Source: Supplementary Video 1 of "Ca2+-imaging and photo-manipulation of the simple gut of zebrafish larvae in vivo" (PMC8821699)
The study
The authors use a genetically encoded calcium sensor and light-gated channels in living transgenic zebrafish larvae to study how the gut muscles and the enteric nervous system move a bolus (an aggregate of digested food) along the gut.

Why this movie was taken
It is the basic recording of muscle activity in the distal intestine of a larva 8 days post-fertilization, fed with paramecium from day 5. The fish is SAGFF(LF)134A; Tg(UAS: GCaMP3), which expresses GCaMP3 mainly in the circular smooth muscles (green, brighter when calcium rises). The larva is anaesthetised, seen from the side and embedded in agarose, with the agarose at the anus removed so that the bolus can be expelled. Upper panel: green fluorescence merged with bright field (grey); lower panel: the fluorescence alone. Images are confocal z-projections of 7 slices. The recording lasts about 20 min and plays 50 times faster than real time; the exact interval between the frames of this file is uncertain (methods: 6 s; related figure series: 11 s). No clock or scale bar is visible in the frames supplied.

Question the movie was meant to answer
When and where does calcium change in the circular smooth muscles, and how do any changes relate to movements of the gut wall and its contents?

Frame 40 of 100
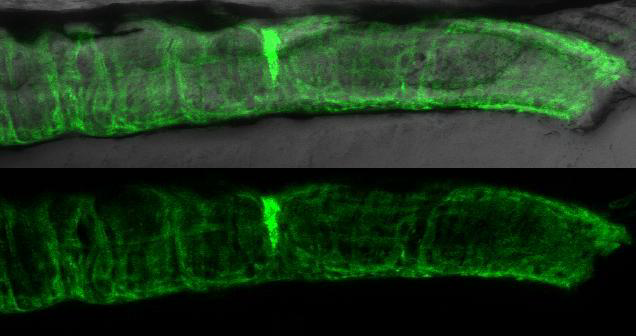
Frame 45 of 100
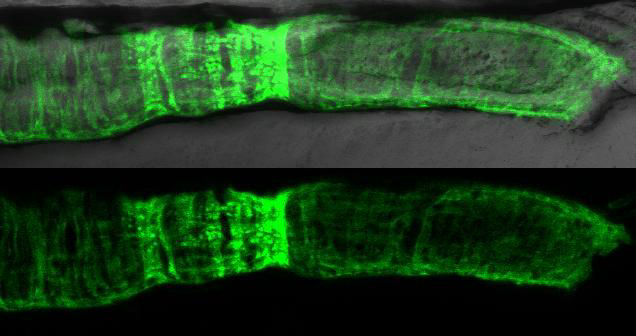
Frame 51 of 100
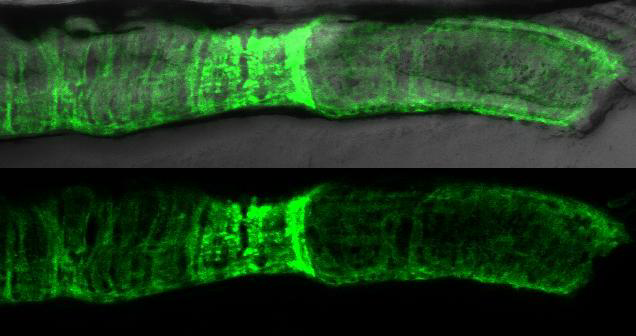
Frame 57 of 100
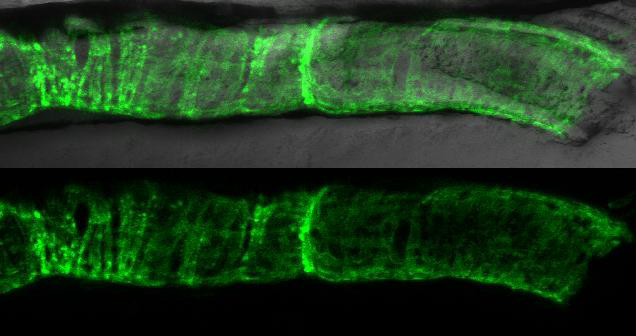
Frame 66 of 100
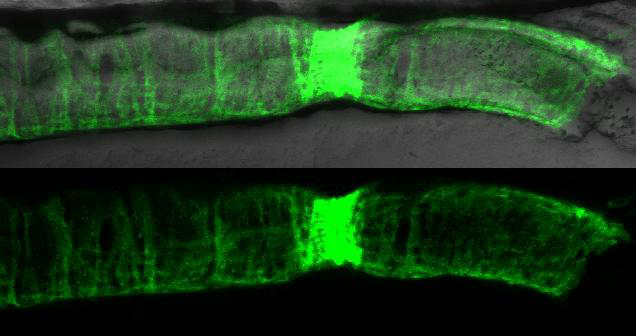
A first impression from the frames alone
Active site steps toward the anus between contractions, while filling within a contraction is largely headward. The three strong contractions occupy progressively more anal muscle (frames 45-51, 66-71, 85-90), yet at some stage each recruits fibres headward of its first ring. Net progress toward the anus therefore comes from relocation of the starting site between events, separated by several minutes, more than from a travelling calcium wave. This would be a stepwise form of peristalsis. Possible causes are excitability that follows the bolus, refractoriness of muscle that has just fired, or chance with only three events.

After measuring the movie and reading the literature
Gut contractions step anally, as already published
In one fish larva, three bouts of gut muscle calcium start progressively nearer the anus, as the source paper already shows, but spread within bouts accounts for most of that advance and only one of the three bouts shows a clear wave running towards the anus.

Three bouts of muscle calcium accompany movement of the bolus in this one larva. The first reader proposed that the active site hops towards the anus between bouts and fills mainly headward within them, so that hopping gives most of the progress.

What could not be tested comes first. Nothing in the movie perturbs nerves or distension, frames are about 11-12 s apart, and no other supplied movie combines dense muscle labelling with a moving bolus. One published result goes against a strictly bolus-driven account: an unfed larva in Fig. 5b also has strong repeated events.

The stepping is seen in 3 of 3 bouts. In wall coordinates, checked against an independently tracked dark gap (median error 2.6 px), they start at x = 284, 305 and 420, and all three recruit headward muscle.

The comparison does not hold. The bouts advance anally by 29, 83 and 84 px, while the jumps between them are -8 and +32 px. The within-bout share exceeded half in all 24 settings tried: 83-91% in one set and 65% upwards in a wider one, where the highest values are unreliable. The lowest come from counting bout 3's faint early spot as its start. The jump into bout 3 then exceeds that bout's own anal spread, which is the one point in the reader's favour.

I do not claim three travelling waves. Only bout 2 (1 of 3) shows a clear anal-going front, closing on the dark gap from 91 to 5 px in six frames without registration. Bout 1 creeps, and bout 3 fuses two separately lit patches. Lasting refractoriness is contradicted, since 2 of 2 later bouts re-excite muscle from the bout before.

The likeliest account is the authors' own: repeated peristaltic reflexes starting oral to the bolus, with descending and ascending waves in 14 of 22 events each. Fig. 2d plots this recording and Fig. 2f draws successive starts moving anally. By eye, onsets lie headward of the solid bolus in 3 of 3, but headward of the fluid edge in only 2 of 3. With the bolus blocked, one sparsely labelled region fired about nine times without marching, which fits but is weak. Work on rabbit colon describes the same cycle. The trigger here remains untested.

What is left as new is the wall-registered split, from one fish. The finding is already published in substance and its distinctive inference is not supported.

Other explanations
1) First reader's version (relocation outweighs travelling spread). For: starts step; event 3 starts 12-74 px beyond event 2's limit in 10 of 12 settings; 2 of 3 events lack a clear anal wave. Against: within-event share above half in 24 of 24 settings; transition 1 needs almost no jump (-21 to +7 px). Only transition 2 supports it. Likelihood 0.12.
2) Lasting refractoriness. For: onsets lie near or past the previous limit. Against: 2 of 2 later events re-recruit muscle from the event before (to x=249 and x=289). Brief or partial refractoriness not excluded. Likelihood 0.03.
3) Intrinsic descending activity independent of bolus. For: unfed larva in Fig. 5b. Against: the stuck-bolus site does not march, but labelling is sparse. Likelihood 0.15; overlaps with the best explanation.
4) Tissue sliding or shortening as main cause. Against: persists after registration, and fibres between front and gap light up. Likelihood 0.04.
5) Chance order of three starts (1 in 6). Not excluded from this fish.

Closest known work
PMC8821699 (source, opened): nearest; same recording, same stepped starts, same two-way spread. Left as new: only the wall-registered share (65% or more within events) in one larva.
PMC3997013 (Discussion and passages opened; rabbit distal colon): contraction at and oral to the bolus, displaced fluid distends the next stretch, repeated sequentially; intermittent. Differs in species, readout (diameter/pressure) and timescale.
PMC8355373, PMC7040375, PMC9837477, PMC3732893: seen in searches only, not opened; leads.

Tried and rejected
Lab-frame kymograph not used for the comparison because the wall slides. My first draft gave 83-91% as the range; a wider test lowered the floor to 65% and showed the precursor matters. Some settings give over 100% because event 2's limit reaches a bright column near x=410, so the top of the range is unreliable. I also dropped the statement that all onsets sit at the oral edge of the contents: event 3 starts over the fluid pocket. Micrometres avoided because I did not verify the scale bar. Video 2 ventral-wall tracking too noisy.

